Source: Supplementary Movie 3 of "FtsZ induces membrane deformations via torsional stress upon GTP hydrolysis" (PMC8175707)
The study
The authors add purified FtsZ to giant unilamellar vesicles (GUVs) made of E. coli lipid extract, pull soft lipid tubes from the deflated vesicles with optical tweezers, and examine how FtsZ and its GTPase activity affect the membrane. No cells are present in this assay.

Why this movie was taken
It follows one lipid tube after pulling. FtsZ-YFP-mts, a fluorescent FtsZ fusion that binds membrane on its own and is GTPase-active, was added outside the vesicle with GTP. Green is FtsZ-YFP-mts; red is lipid (ATTO655-DOPE); overlap looks yellow. Single panel, spinning disk confocal: the vesicle is at the left and the tube runs to the right, presumably toward the optically trapped bead, which is not evident in the frames supplied. The printed clock, read as min:s, runs from 00:00 to 08:30; the methods state imaging at 1 frame per second. No scale bar is visible.

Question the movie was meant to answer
Over time, where is FtsZ found along the vesicle and tube, and does the shape of the tube change or stay the same?

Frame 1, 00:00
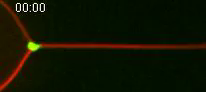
The system is a minimal stand-in for bacterial division: a lipid membrane plus one division protein. FtsZ is a tubulin relative that, with GTP, assembles into filaments; GTP hydrolysis then drives subunit turnover and, in other reconstitutions, treadmilling. In E. coli, FtsZ reaches the membrane through FtsA and ZipA, but the mts here is an amphipathic helix that inserts directly into the lipid leaflet. FtsZ-YFP-mts was added outside, so any filaments act on the outer surface of the vesicle and tube, the reverse of their cytoplasmic side in a cell. The pulled tube is soft enough to report force: filaments with their own curvature or twist could bend it, whereas a passive coat should leave it straight.

At the start, FtsZ-YFP-mts is concentrated in one bright patch at the neck, where the vesicle membrane tapers into the tube. The rest of the vesicle outline and the tube show mainly lipid, though sparse FtsZ could be too dim to see. The patch may reflect preference for the neck's curvature, or a protein-rich area already there when the tube was pulled; one frame cannot distinguish these. The tube is straight and continuous, as expected for a membrane held in tension, with no visible FtsZ-driven deformation yet.

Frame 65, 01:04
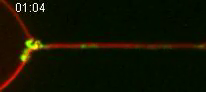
FtsZ-YFP-mts is spreading onto the tube while its neck assembly reorganises. The first lasting FtsZ stretch appears mid-tube by about 00:15 to 00:21, well away from the neck, with no FtsZ trail leading to it from there; a faint streak may slide into it from farther out. A second patch appears nearer the neck at about 00:40, slides outward and meets the first by about 00:55. Patchy signal suggests that filaments or small bundles form locally, probably from protein binding out of solution, then slide along the membrane and join. Bare-looking lipid remains between the patches.

At the neck, the compact patch opens into lobes that now overlap strongly with lipid, so membrane may be folded into the cluster. A separate FtsZ patch enters view on the vesicle flank at about 00:51, travels steadily along it and lies against the neck assembly from 01:01. Protein-rich areas therefore drift over fluid membrane and can be gathered at the neck, so the neck need not be where they form. The tube remains essentially straight: this sparse FtsZ has not visibly bent it.

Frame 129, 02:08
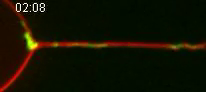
FtsZ-YFP-mts is now deforming the tube at two places. Shallow bends grow in both the mid-tube patch and the distal stretch from about 01:30, and by 02:00 to 02:08 both are wavy to a similar degree, the distal one over a longer stretch. The bends lie where FtsZ has accumulated, while the lipid-dominated segment between patches stays nearly straight. A general loss of tension or thermal undulation should not favour coated stretches, so filaments there probably impose their own curvature or twist on the soft membrane. A wavy tube has a longer contour between its ends, so extra membrane probably comes from the vesicle. This movie alone cannot show whether GTP hydrolysis is needed.

At the neck, a small cluster containing FtsZ and lipid detaches at about 01:49 and sits farther along the tube by 02:08. Fainter FtsZ streaks from the tube next to the neck run ahead of it and reach the mid-tube patch after about 02:00, and another stretch slides outward into the distal coat over the same seconds. Sliding along the tube is therefore one supply route, without excluding binding from solution. FtsZ also appears along the opposite flank of the vesicle from 01:38, continuous with the neck cluster, so the neck assembly keeps rearranging.

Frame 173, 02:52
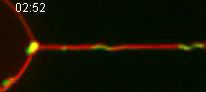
FtsZ-YFP-mts bends both coated stretches more strongly and turns them over. The mid-tube bend, already visible at 02:08, is a clear S by 02:52, and its crest and trough change places every few seconds on the way. The distal coat keeps one order, trough-crest-trough going outward, until 02:36, then inverts to crest-trough-crest within about a second at 02:37 and sharpens into a tighter zigzag that keeps the new order. The lipid-rich segment between them remains straight, strengthening the case for local filament-driven deformation. Such inversions are how a coil turning about the tube axis would look in one optical plane; snapping or fluctuation of a softly bent coat remains possible.

The small cluster shed from the neck keeps drifting outward, and the mid-tube patch shifts the same way. Membrane flowing from the vesicle to supply the longer, bent contour may carry them, though diffusion could contribute. At the neck, the FtsZ lobe on one vesicle flank merges into the cluster by 02:23, and a lobe lies on the opposite flank by 02:26, so the assembly probably moves around the neck before compacting. Another FtsZ patch appears farther along that flank from about 02:50.

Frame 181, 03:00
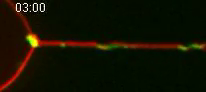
FtsZ-YFP-mts keeps the mid-tube patch bent but reverses the bend. The patch runs crest then trough going outward at 02:53; by 02:55 this order has inverted, and it stays so through 03:00, while the distal zigzag keeps its phase. A flip followed by several stable seconds suits a coil turning about the tube axis, though a soft coat snapping between bent states would look the same in one plane. The distal coat inverted only at 02:37, so it probably turns less often, perhaps because it is stiffer or lies nearer the bead.

FtsZ in the mid-tube patch also reaches farther outward, yet the small cluster nearer the neck stays put. Eight seconds is too short to tell whether its slow outward drift has stopped; filament growth or rearrangement, or diffusion, could extend the patch independently.

At the neck, the FtsZ lobe swaps vesicle flanks within about a second, consistent with the assembly swinging around the junction. The separate flank patch sets off toward the neck at about 02:59 and dims to a faint smear by 03:00, probably because it passes partly out of focus on the curved vesicle.

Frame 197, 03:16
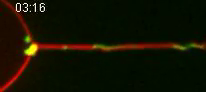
FtsZ-YFP-mts keeps the mid-tube patch bent while its orientation reverses three more times: trough first until 03:02, crest first from 03:03 to 03:08, trough first from 03:09 to 03:12, then crest first from 03:13 to 03:16. The distal zigzag holds its phase throughout, so the two coats are mechanically uncoupled or unequally constrained. Holds of several seconds separated by changes within about a second make intermittent turning about the tube axis a good candidate for the mid-tube coat, but one image per second in one plane gives neither direction nor handedness, and a bend snapping both ways still fits.

The neck assembly now gathers the separate flank patch. The patch brightens close to the junction at 03:02 as the main lobe returns to that flank, touches it by 03:04 and is fused into one elongated body by 03:06, which then compacts. Protein-rich areas can therefore join the neck assembly after sliding over the vesicle, as filaments that stick to one another would. A different patch appears on the opposite flank at 03:11 and stays in view, separate, to 03:16. No split from the main cluster is visible, so it probably drifted into focus; new assembly there is possible.

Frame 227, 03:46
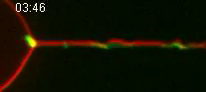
FtsZ-YFP-mts reorients the distal coat again. Its zigzag keeps its phase through 03:34, then inverts to crest before trough by 03:36 and holds through 03:46. The coat is therefore free to turn but does so rarely, perhaps resisted by neighbouring membrane or the bead. The mid-tube coat inverts more often, at about 03:23, 03:35 and 03:40; the second comes within about a second of the distal change, but the others do not, so coupling is loose at most. Both keep their bends while reorienting, as expected for coils turning or bends snapping over. At 03:46 FtsZ and lipid look displaced from each other, probably because the tube moved between channel exposures, so this is not evidence of a split tube.

The small cluster stays at nearly the same distance from the neck, arguing against steady outward membrane flow over this half minute. At the neck, the patch beside the junction on the opposite flank stays separate until 03:31; by 03:32 a strand joins it to the assembly, and by 03:35 both form one lobe on that flank. The neck has probably gathered this second patch as the body swung toward it. Other FtsZ patches higher on the same flank, seen from 03:28, move away from the neck, so it does not capture every passing patch.

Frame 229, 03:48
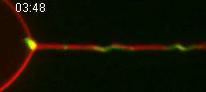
FtsZ-YFP-mts holds both coated stretches in the same bends over these two seconds. The mid-tube coat keeps its trough-then-crest order going outward and the distal zigzag its crest-then-trough, while the lipid-rich membrane between them stays straight. The coats therefore pause between reorientations. If they are turning coils, the turning is probably intermittent, as also expected for a bend that snaps between preferred states.

Lipid and FtsZ are largely back in register by 03:47 and follow the same bends by 03:48, supporting the view that the mismatch at 03:46 was tube motion between exposures and that the coat bends the membrane itself. The small cluster keeps its distance from the neck and moves from one edge of the tube toward its midline, but the 03:46 mismatch makes its starting side unreliable, so this adds little evidence for circumferential movement. The neck lobe stays on the same flank.

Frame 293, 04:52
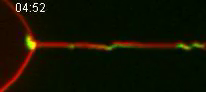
FtsZ-YFP-mts extends the distal distortion of the tube. At 03:50 the distal coat changes within about a second: the membrane beyond its trough, straight and dim in FtsZ since 03:36, becomes a bright crest. By 04:51 to 04:52 a bright crest also stands on the neck side, giving crest, trough and second crest, like a coil seen over more than one turn. Strands that brighten this abruptly have probably turned into focus, although added or tighter-packed filament could contribute. The mid-tube coat is far more restless, changing its bend order every few seconds with holds of up to about 13 s, and ends trough first; the distal trough-then-crest order holds from 03:50, so the two still reorient separately.

The small cluster resumes a slow outward drift, and the mid-tube bend moves outward by a similar amount. This partly revives membrane flow from the vesicle, perhaps drawn out by the growing contour.

At the neck, the FtsZ lobe reaches along one flank and withdraws repeatedly: a satellite patch stands off from the cluster from 04:00 to 04:14, lies against it until about 04:27, stands off again until 04:47, fades, and is back on the assembly by 04:52. The assembly is therefore cohesive but rearrangeable, as linked filaments on fluid membrane would be.

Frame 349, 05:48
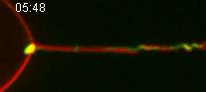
FtsZ-YFP-mts shifts the mid-tube bend outward, towards the distal coat. The bend advances mostly up to 05:20, then little further, and outpaces the small cluster about sixfold. Shared membrane flow therefore cannot explain most of this movement; coat sliding, filament growth and turnover, or a bend travelling through the coat are likelier.

Faint FtsZ now extends both behind the bend and towards the distal coat, making the bare-looking lipid between them shorter and less distinct. The mid-tube coat goes on reversing as it travels, about every three to twelve seconds: trough first from 04:58, crest first from 05:10, briefly trough first at 05:16, crest first to 05:23, trough first to 05:29, crest first at 05:30, trough first from 05:33, crest first from 05:37 and trough first again by 05:48. The distal coat keeps its crest-trough-crest order, but its crests draw slightly closer, mainly after 05:29, probably as a coil compressing like a spring.

At the neck, the satellite patch re-forms by 05:20, closes back by 05:39, and the compact assembly swings to the opposite flank by 05:48.

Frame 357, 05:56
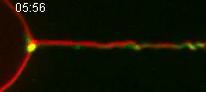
FtsZ-YFP-mts flips the mid-tube bend again. It runs trough then crest at 05:48, has inverted to crest first by 05:49, and keeps that order through 05:56. One fast reversal followed by several seconds of holding again suggests intermittent turning or snapping rather than steady rotation. The bend also shows no sustained outward advance here, so the travel seen up to 05:48 has paused. The distal coat keeps its crest-trough-crest order but shifts slightly outward without tightening further, so it still responds independently. The small cluster barely moves along the tube, arguing against membrane flow as the cause of the distal shift. At 05:56 FtsZ lies to one side of the lipid, probably because the tube moved between channel exposures.

At the neck, the elongated FtsZ assembly becomes smaller and rounder by 05:55. Faint FtsZ, clearest at 05:53, appears on the opposite flank and lies closer to the junction by 05:56. Part of the assembly may be swinging around the neck, or a separate patch may be drifting in; no merger is visible.

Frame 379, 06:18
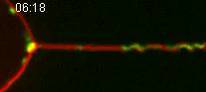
FtsZ-YFP-mts winds the mid-tube coat into more bends. A single crest and trough at 05:56 becomes trough-crest-trough by 06:03, and this pattern is clear again at 06:18, like a coil seen over more than one turn. The sharper, closely spaced bends probably reflect filaments packing together or adding subunits. The distal coat keeps its crest-trough-crest order, but an extra trough on its neck side is clearer from 06:11. By 06:18 even the lipid-rich membrane between the coats undulates, so my picture of a straight gap no longer holds: sparse FtsZ may act there, or neighbouring coats may transmit their bends. Bare-looking tube nearer the neck stays straight, and the small cluster barely moves after a slight outward step by 06:03.

At the neck, the FtsZ assembly lies on the opposite flank from about 06:00 to 06:12. By 06:15 its compact body is back where it started, leaving a faint strand and a small patch on the flank it left, as a cohesive body trailing loosely linked filaments would. Patches also approach along the other flank at 05:57 to 06:00 and 06:16 to 06:18, but each fades before any visible capture.

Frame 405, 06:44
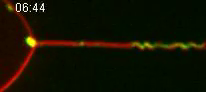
FtsZ-YFP-mts is joining the two tube coats into one nearly continuous, bent coat, and the two halves move toward each other. FtsZ signal in the membrane between them strengthens unevenly from about 06:20 and bridges them by 06:44. Binding from solution, filament growth or spreading from either coat could fill the gap.

The neck-side edge of the mid-tube coat moves outward, mainly after 06:31, while its bends tighten into a closely spaced crest-trough-crest-trough zigzag. Over the same interval the distal crest and trough slide back toward the vesicle by about half as much. Bare tube left behind is straight, so this stretch probably relaxes once its coat withdraws, again tying bending to FtsZ. Opposing movements cannot come from one outward membrane flow, and the small cluster barely moves; filaments sliding together, or a coil compressing, explain them better. The mid-tube bend order still varies between views, so reorientation continues.

At the neck, the FtsZ assembly stays compact on one flank through 06:40, then lies on the other by 06:44 as the junction itself shifts sideways. Nearby flank patches disappear without visible merger.

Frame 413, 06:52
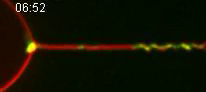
FtsZ-YFP-mts holds the joined tube coat in much the same bends through 06:51, then shifts them within about a second. By 06:52 crests and troughs on both the neck-side and distal parts of the coat lie farther outward, yet its neck-side edge hardly moves. This suits a coil turning partway about the tube axis, which would make bends appear to travel without carrying the coat along, though filament rearrangement or a snap between bent states could look the same. Both parts now change together, unlike most earlier reorientations, so their joining may have coupled them mechanically. FtsZ in the coat remains uneven, with a dim stretch before the bright distal bend. The small cluster keeps its distance from the neck, and the bare tube stays straight.

At the neck, the FtsZ assembly changes flanks between 06:47 and 06:49. At 06:48 a faint FtsZ strand remains on the old flank while the compact body lies at the junction, suggesting a swing that leaves a loosely attached tail.

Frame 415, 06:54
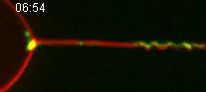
FtsZ-YFP-mts holds the joined tube coat in essentially the same bends over these two seconds. The neck-side crests slip slightly back toward the vesicle at 06:53 and return by 06:54, while the bright distal bend barely moves. The outward shift at 06:52 therefore looks more like back-and-forth rocking than the start of sustained turning, and it is weaker evidence than I suggested that the joined coats move as one. At 06:54 FtsZ sits slightly to one side of the lipid, probably because the tube moved between channel exposures.

The clearer change is at the neck. By 06:54 a small FtsZ patch appears on the flank opposite the main assembly, joined to it by a faint strand. This probably is the loose tail seen at 06:48 coming back into focus, though a passing patch touching the assembly would look similar. The tube's vesicle end shifts toward that flank while the bare tube stays straight, as expected for membrane under tension sliding sideways on a fluid vesicle.

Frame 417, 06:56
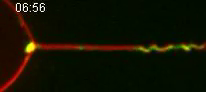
FtsZ-YFP-mts at the neck returns to one compact assembly as the junction recentres on it. The small patch on the opposite flank dims at 06:55 and is gone by 06:56, along with its strand. Its gap to the main body barely shortens before it fades, so it more probably swung out of focus around the neck than was reeled in, though merging within the final second is possible. The tube's vesicle end slides back toward the main assembly over the same two seconds, so the sideways shift at 06:54 was a brief excursion, as a neck free to move over fluid membrane allows.

The joined tube coat keeps its bends nearly unchanged, with no turning or flip. FtsZ and lipid are back in register and follow the same crests and troughs, supporting tube motion between exposures as the cause of the 06:54 offset. The small cluster stays put and the bare tube remains straight.

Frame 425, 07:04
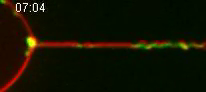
FtsZ-YFP-mts at the neck swings across the junction again and leaves part of itself behind. The assembly stays compact on one vesicle flank through 07:01. By 07:03 its bulk lies toward the other flank, with a tail trailing along the old one, and by 07:04 that tail is a faint, almost separate patch. This repeats the sequence at 06:47 to 06:49 and favours a cohesive body with loosely linked filaments that lag when it moves. Other FtsZ patches come into view farther along the vesicle, with no visible capture.

The joined tube coat holds its bend order. Its neck-side trough moves slightly outward by 06:59 and returns by 07:03, again more like rocking than sustained turning. At 07:04 FtsZ and lipid are out of register mainly in the neck-side part, probably because that stretch moved between channel exposures while the distal bend held steady; the two parts therefore still seem only loosely coupled. The small cluster stays put, and faint FtsZ just beyond it leaves the tube nearly straight.

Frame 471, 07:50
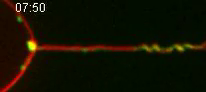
FtsZ-YFP-mts tightens the joined tube coat, compressing it from both sides. The neck-side part gains closely spaced bends from 07:27, showing crest-trough-crest-trough at 07:35 and again at 07:50. By 07:50 its neck-side edge has moved slightly outward while the bright distal bend has moved back toward it. As between 06:18 and 06:44, opposing movements cannot come from outward membrane flow alone; filaments packing together, or a coil compressing like a spring, fit better. Bend positions still vary between views, so the coat keeps rearranging as it tightens.

Membrane beside the small cluster now undulates gently at 07:42 and 07:50, so I would qualify my 07:04 reading: even sparse FtsZ may bend the soft tube weakly, although fluctuation is possible for so shallow a bend. The cluster itself drifts outward only slightly.

At the neck, the compact FtsZ body is back on the old flank by 07:12, stays mostly there through 07:42, and swings across again by 07:50. A flank patch comes right up to it at 07:40, backs off by 07:42 and wanders to and fro until 07:50. This is the restless movement expected of diffusion on fluid membrane, and it shows that contact with the neck does not always lead to capture.

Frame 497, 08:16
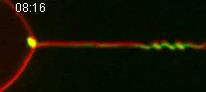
FtsZ-YFP-mts is turning the joined tube coat into a more regular coil. At 07:50 a broad, shallow trough still separates the neck-side and distal parts. By 07:59 a crest has formed there, and closely spaced crests and troughs then persist through 08:16. Filaments filling or packing into the gap would make the bending continuous. The coat still rocks slightly, but I see no full reversal after 07:59, as though joining has stabilised it. The distal bend has shifted slightly outward again, so the two-sided compression I described at 07:50 has not continued. At 08:16 FtsZ lies to one side of the lipid, probably because the tube moved between exposures. The small cluster fades and drifts only slightly outward on nearly straight membrane.

At the neck, the FtsZ assembly extends a tail along one vesicle flank from 07:54 and keeps it through 08:12. By 08:16 the tail is gone and the body is compact on the opposite flank; it may have been pulled in or swung out of focus. Separate flank patches again come and go without visible capture.

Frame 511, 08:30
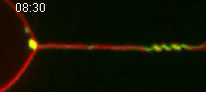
FtsZ-YFP-mts ends the movie holding the soft tube in a compact, evenly pitched coil. The broken coat at 08:16 becomes three closely spaced bright turns by 08:28 to 08:30. Its distal part shifts slightly toward the vesicle while its neck-side edge stays nearly fixed, as expected for a coil compressing like a spring, through filaments packing together or changing curvature. The bright turns slope the same way, and the segments linking them are dimmer. This favours a helix, seen mainly on one face, over a flat zigzag, although one optical plane cannot give its handedness. Bare tube stays nearly straight, so strong deformation still tracks FtsZ.

The small cluster brightens again in place, so the fading I described at 08:16 was probably focus rather than protein loss.

At the neck, a tail reappears on one flank from 08:21, is beaded at 08:25 and is gone by 08:28, when a strand lies on the opposite flank. The tail may have swung around, but faint FtsZ was already on that flank at 08:25.

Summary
FtsZ-YFP-mts assembles on the outer surface of a soft lipid tube and bends it locally, probably because GTP-bound filaments have their own curvature and twist; vortices of the same fusion on flat membranes have likewise been read as intrinsic filament helicity (PMC5979038). At 00:00 FtsZ is concentrated at the vesicle neck and the tube is straight. The first tube patch appears mid-tube by about 00:15 without a trail from the neck, so binding from solution probably supplies it; a cluster and fainter streaks slide out from near the neck around 01:49 to 02:10 and add more. Bends grow from about 01:30, and by 02:08 both mid-tube and distal coats are wavy while the lipid-rich membrane between them stays nearly straight. The mid-tube coat then reverses every few seconds, the distal coat only at 02:37, 03:36 and 03:50. The mid-tube bend moves outward from 04:52 to 05:48, about six times as far as the cluster, so membrane flow alone cannot carry it. From 06:18 the two coats move toward each other, FtsZ bridges them by 06:44, and by 08:30 they form a compact, coil-like stretch. The neck assembly persists throughout, swinging between flanks, trailing tails and gathering some vesicle patches.

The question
The movie answers this clearly for location and shape change, but only partly for mechanism. FtsZ stays concentrated at the neck, appears transiently on the vesicle flanks, and accumulates unevenly along the tube. The tube does not keep its shape: it is straight at 00:00, bent at two coated stretches by 02:08, zigzagged along a nearly continuous coat at 06:54, and tightly coiled at 08:30. Lipid follows the bends, so the membrane itself deforms, and the largely bare tube near the neck stays nearly straight. A helix is likely, but one optical plane proves neither it nor its handedness. Without a GTPase-deficient comparison, the role of hydrolysis remains open.

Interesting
1. The coats converge, join and compact between 06:18 and 08:30, with the two ends moving toward each other. FtsZ may work like a spring, with packing or changing filament curvature shortening its pitch. On flat membranes, subunits of this fusion stay in filaments only about 12 s (PMC5979038); if that holds here, the coil outlives its parts many times over. I am confident of the compaction but unsure of its cause. Measuring pitch, FtsZ intensity and bead force together, with GTPase-deficient FtsZ for comparison, would test this.

2. Mid-tube bends flip within about a second and hold for a few seconds, at most about 13 s (for example 02:53 to 02:55 and 05:48 to 05:49), whereas the distal coat flips three times and full reversals are not evident after 07:59. Longer or joined coats may resist turning. Confidence in the flips is high; that they are rotation is less certain, since snapping could mimic it. Fast volumetric imaging with sparsely labelled filaments would distinguish these.

3. The neck assembly gathers some vesicle patches, most clearly one that slides in and fuses at 02:59 to 03:06; another docks at 01:01, and a third probably joins at 03:32 to 03:35. Others recede or touch and retreat (07:40). It may be a cohesive, loosely linked filament network held by neck curvature. Confidence is high for its mobility and for the 03:06 fusion, low for curvature preference, since it was present from the first frame. Adding FtsZ after pulling tubes of different radii, and photobleaching the neck, would test recruitment and exchange.

